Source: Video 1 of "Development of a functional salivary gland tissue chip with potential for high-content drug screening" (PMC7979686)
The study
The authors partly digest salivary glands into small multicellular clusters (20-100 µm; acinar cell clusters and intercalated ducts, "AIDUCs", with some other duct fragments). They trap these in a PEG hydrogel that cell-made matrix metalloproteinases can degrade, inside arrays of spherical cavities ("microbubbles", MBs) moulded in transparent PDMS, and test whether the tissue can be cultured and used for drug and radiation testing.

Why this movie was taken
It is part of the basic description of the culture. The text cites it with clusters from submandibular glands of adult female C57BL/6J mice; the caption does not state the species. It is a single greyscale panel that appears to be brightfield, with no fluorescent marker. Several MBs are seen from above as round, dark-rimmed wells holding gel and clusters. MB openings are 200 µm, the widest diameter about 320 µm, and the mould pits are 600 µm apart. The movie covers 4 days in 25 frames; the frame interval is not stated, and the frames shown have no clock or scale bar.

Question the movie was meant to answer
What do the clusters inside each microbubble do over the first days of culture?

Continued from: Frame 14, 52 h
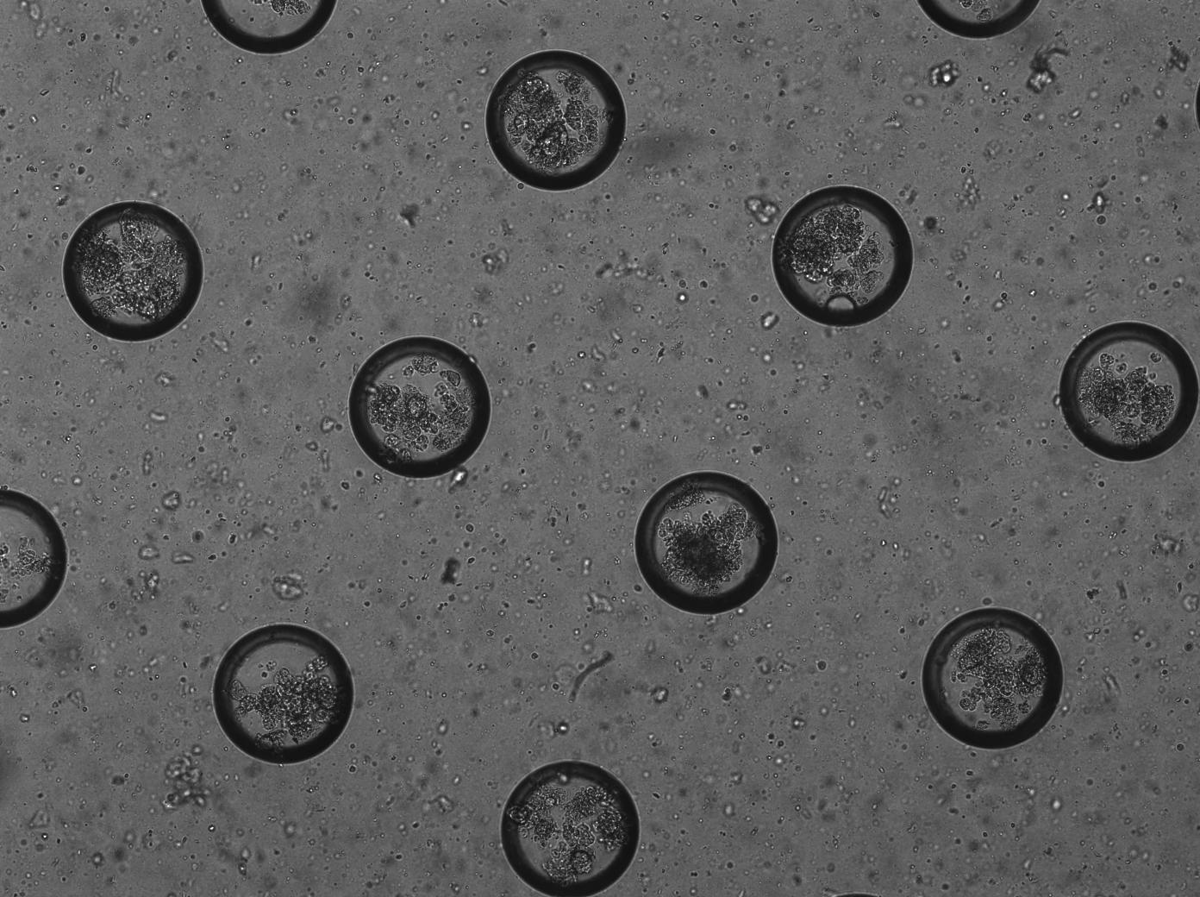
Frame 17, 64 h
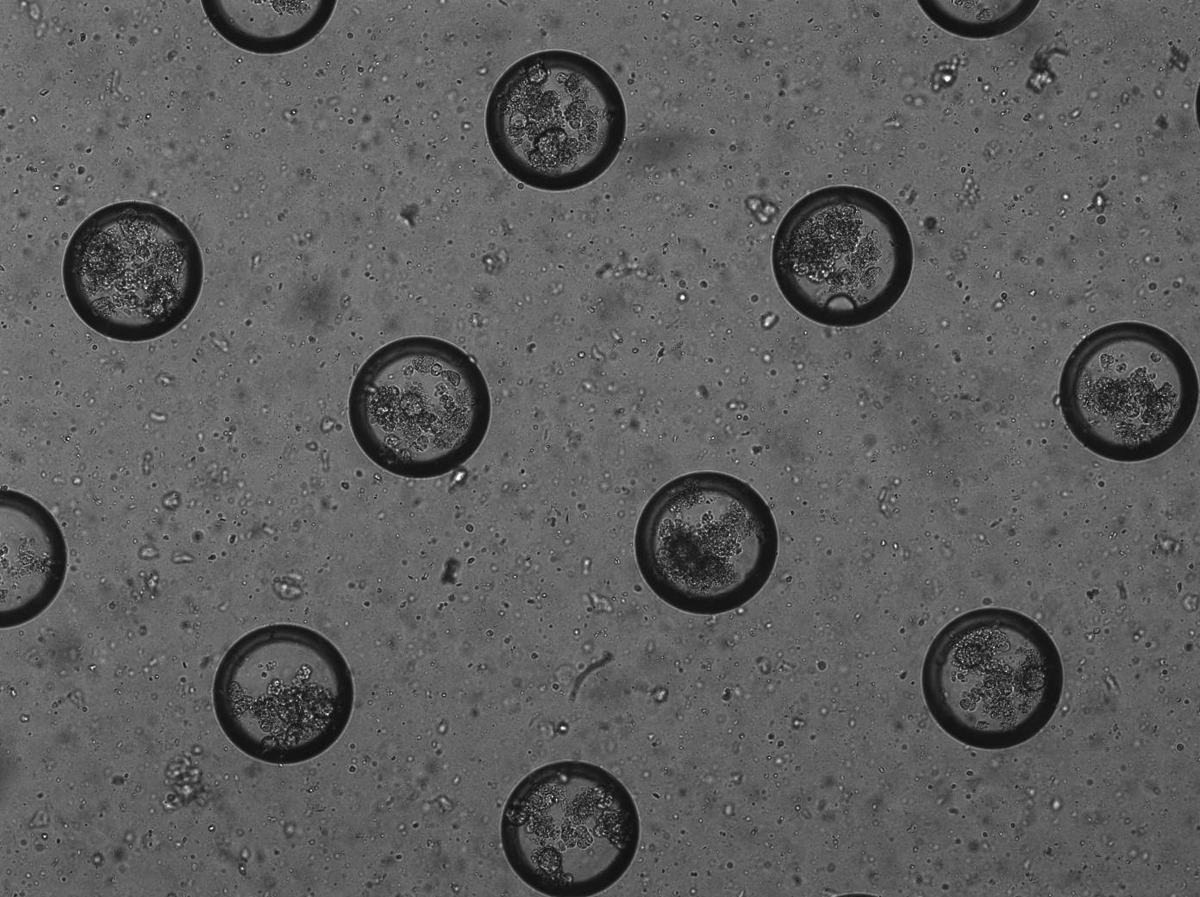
Clusters in several cavities are now moving, joining and rounding up. In the most crowded cavity, the dark core keeps its place until 56 h, then shifts about 17 µm toward one wall by 64 h, so the pause at 52 h was temporary. In another cavity, a ring-outlined body about 40 µm across travels along the wall, covering about 35 µm between 52 and 56 h. The ring within the easily followed granular mass enlarges to about 40 µm. Elsewhere, masses that faced each other across central gel now form one nearly continuous bank, and the tissue beside the widest gel crescent draws back between 60 and 64 h.

Isolated cells suspended in the gel stay within about 1 µm of their places, so the gel as a whole has not liquefied or slumped. The moving tissue is probably pulled by its own actomyosin and cadherin contacts, with metalloproteinases cutting gel only around it. In the same type of chip, blocking Rho kinase makes such tissue lose its sphere shape (PMC9222211), which supports a role for tension. Collapse of dying tissue remains possible, and many small clusters have not moved.

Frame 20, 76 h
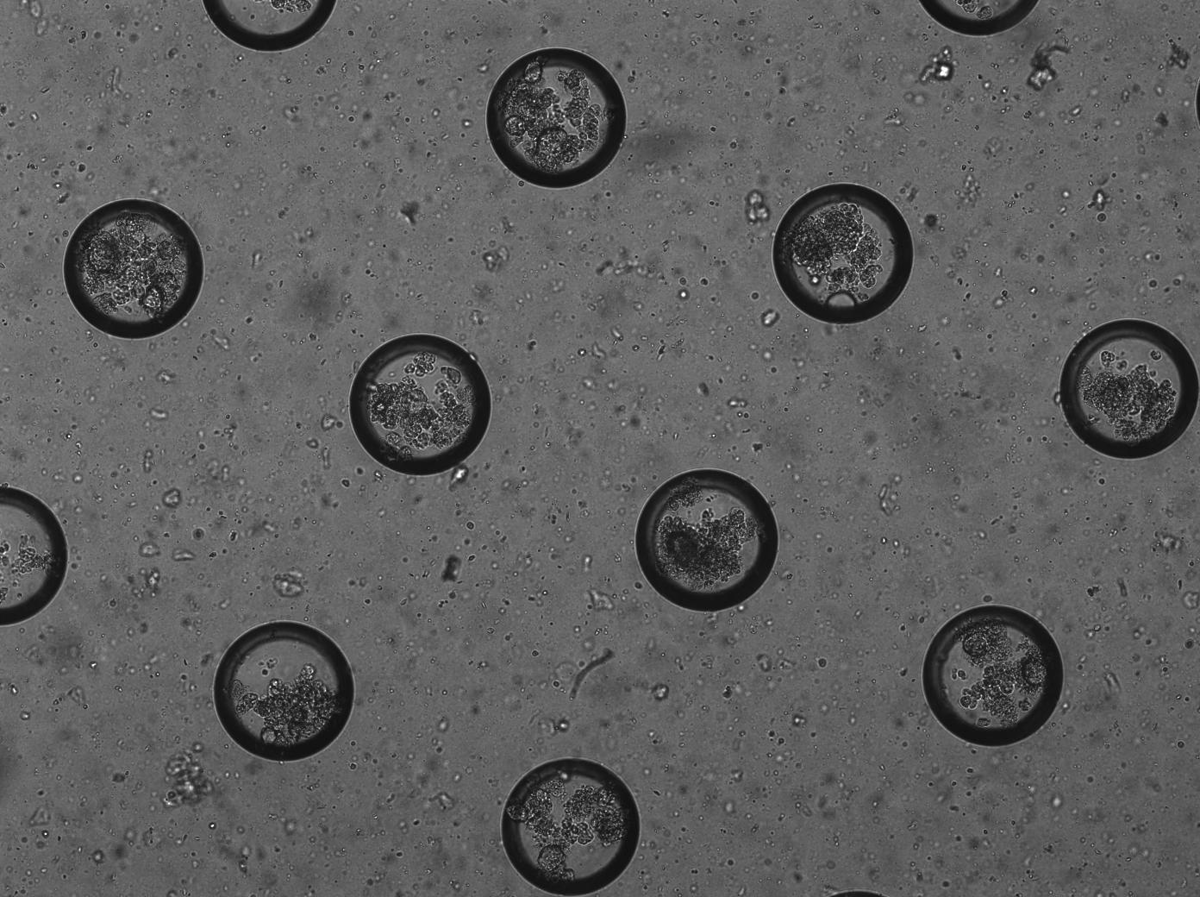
The clusters are settling into a mixed state: a few rounded, ring-outlined bodies sit among many lobed pieces, without wholesale fusion. In the most crowded cavity, the dark core stays near the wall it reached by 64 h, and a ring-like outline becomes clearer within it from 72 h. Ring-outlined bodies in several cavities also persist with little travel. One does not: the ring in the easily followed granular mass, about 45 µm across at 68 h, loses its clean round outline by 72-76 h and becomes angular. Rings in other cavities stay sharp, so focus alone does not explain this. A fluid-filled cyst that leaked, or a compact ball deformed by its neighbours, could each look this way, but no lumen is established.

The bank of joined masses keeps its continuous outline, held probably by cadherin junctions and cortical tension. Between 72 and 76 h, crisp grape-like lobes return in every cavity at once, probably through refocusing, which supports the view that their softening at 44-48 h was mainly optical. Many clusters thus keep their lobes after three days. Viability and secretory function remain unknown.

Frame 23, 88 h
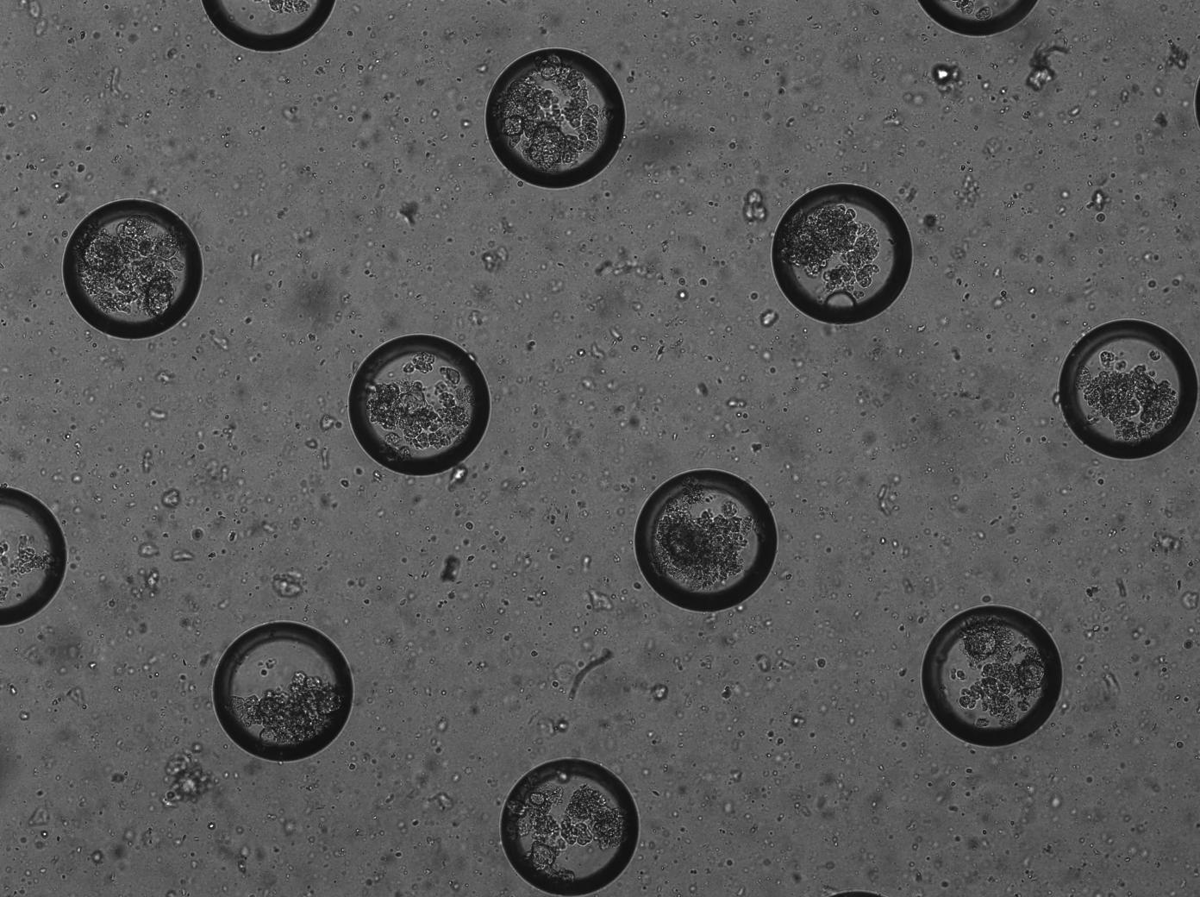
The clusters are rearranging again in some cavities, so the settled state at 76 h was only a pause. In the cavity with the widest crescent of open gel, the tissue front draws back between 80 and 84 h, and clear gel rises from about 30% to 38% of the opening before easing to 33% at 88 h. A small rounded lobe still projects from the bank throughout, joined by a second at 88 h, so the edge has retreated but not smoothed. Cadherin contacts and cortical tension probably pull the mass together. Three small cells left behind in the crescent have not moved, so general slumping of softened gel is unlikely; cutting by metalloproteinases close to the tissue would fit, but is not seen.

In the most crowded cavity, the dark core does not enlarge but edges about 5 µm closer to the wall, and its ring-like outline fades. Paler granular tissue beside it spreads into the gel gap. Rolling, loosening or a new depth in focus are all possible. Elsewhere many lobes keep their places, so the movement is local. Closer packing does not establish fusion, and viability remains unknown.

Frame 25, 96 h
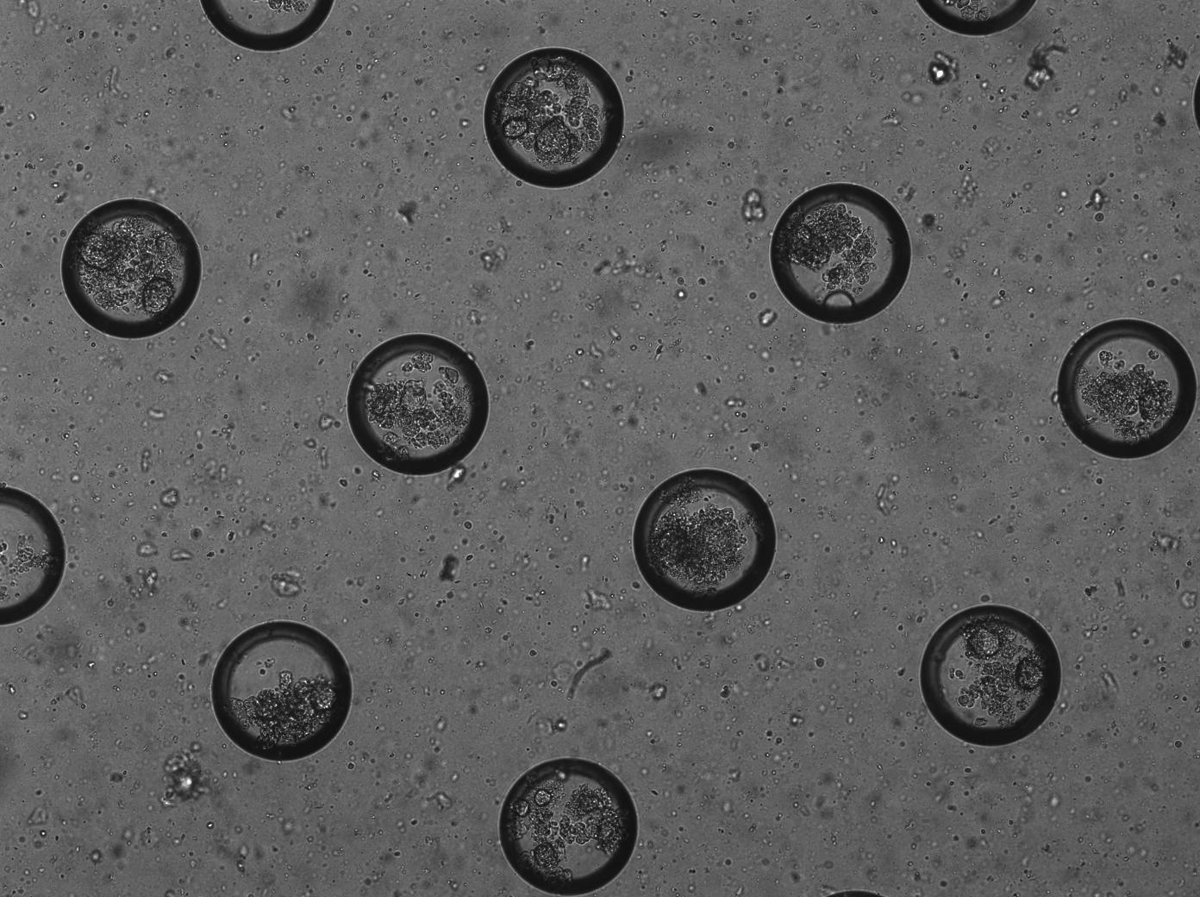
Smooth-edged bodies grow clearer as the fourth day ends, while much of the tissue stays lobed. In one cavity, a large granular cluster beside a smaller ring-outlined body already had a partial dark border before 88 h; this border is now stronger and encloses a body roughly 65-70 µm across. Another cavity's two bodies also gain thicker rims, a third holds a smooth oval about 55 µm long, and a small pale body about 25 µm across stands out in a fourth. Cadherin contacts and cortical tension probably smooth their surfaces, though focus may sharpen the rims and no lumen is established.

In the most crowded cavity, the lobes flanking the dark core lose their separate outlines by 92 h, leaving a broader granular mass, and the core itself looks paler by 96 h. Closer packing, degeneration or a depth change could each explain this. The bank beside the widest gel crescent stays drawn back, and a rounded lobe still projects from it.

Over four days, the clusters have reorganised unevenly: some masses joined or rounded up while small isolated pieces stayed put, without clear outgrowth. Metalloproteinase cutting, viability and secretory function remain unmeasured here.

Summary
Partly digested gland keeps small groups of acinar and duct cells together. Cell-cell adhesion and cortical tension can round these groups up, while the gel restrains them unless it yields or metalloproteinases cut it; this movie shows none of these molecules. At 0 h, each microbubble held many separate, lobed clusters. A first local gathering opened lasting gel pockets in a few cavities between 4 and 8 h, after which the layout changed little through 28 h. From 28 to 64 h the tissue reorganised more: the most crowded cavity's dark core contracted by 40 h and moved about 17 µm toward one wall between 56 and 64 h, and facing masses in another cavity closed the gel between them. Ring-outlined bodies about 30-60 µm across became distinct from 48-52 h. Beside the widest gel crescent, tissue drew back: clear gel rose from about 20% of the opening at 28 h to 32-38% after 84 h. Many small lobes stayed separate, so reorganisation was patchy. General softening at 44-48 h was probably optical.

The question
The movie answers this largely at the level of shape. Clusters stay inside their cavities for four days without clear outgrowth. They gather slightly by 8 h, mostly hold through 28 h, then some contract, join in projection, shift or round up (40, 52, 64 and 96 h), while neighbours remain lobed. Later work on the same type of chip reports that clusters aggregate within 2-3 days into microtissues that keep growing (PMC9222211), which fits this timing, though by 96 h no cavity here clearly holds a single sphere. Brightfield cannot show whether touching clusters fuse, whether bodies contain lumens, or whether cells are alive and secretory. Focus changes and overlapping depths hide some histories, and metalloproteinase cutting is not measured.

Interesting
1. Smooth, ring-outlined bodies form beside clusters that stay lobed, and one enlarged to about 45 µm by 68 h before becoming angular by 76 h. Duct fragments might round up while acini do not: a mouse submandibular duct cell line forms spheroids with lumens (PMC6662831). The difference is fairly certain; the identity and any swelling and collapse of a lumen are guesses. Confocal stacks with acinar (aquaporin-5, Mist1), duct (keratin-7) and tight-junction (ZO-1) markers would test them.

2. The crowded core contracts, moves, then becomes part of a broader granular mass. Contact-driven contraction may be followed by loosening or degeneration, perhaps from limited oxygen. The shape change is fairly certain, the mechanism unknown. Viability and hypoxia dyes, graded loading, and blebbistatin or metalloproteinase inhibitors would separate these.

3. Isolated cells in the gel stay within about 1 µm of their places for days while tissue masses nearby move by tens of micrometres. The gel therefore probably holds as a whole, and motion comes from forces or cutting close to multicellular tissue. I am confident of the contrast, not of the cause. Fluorescent beads in cleavable and uncleavable gels would map where the gel strains and where it is cut.

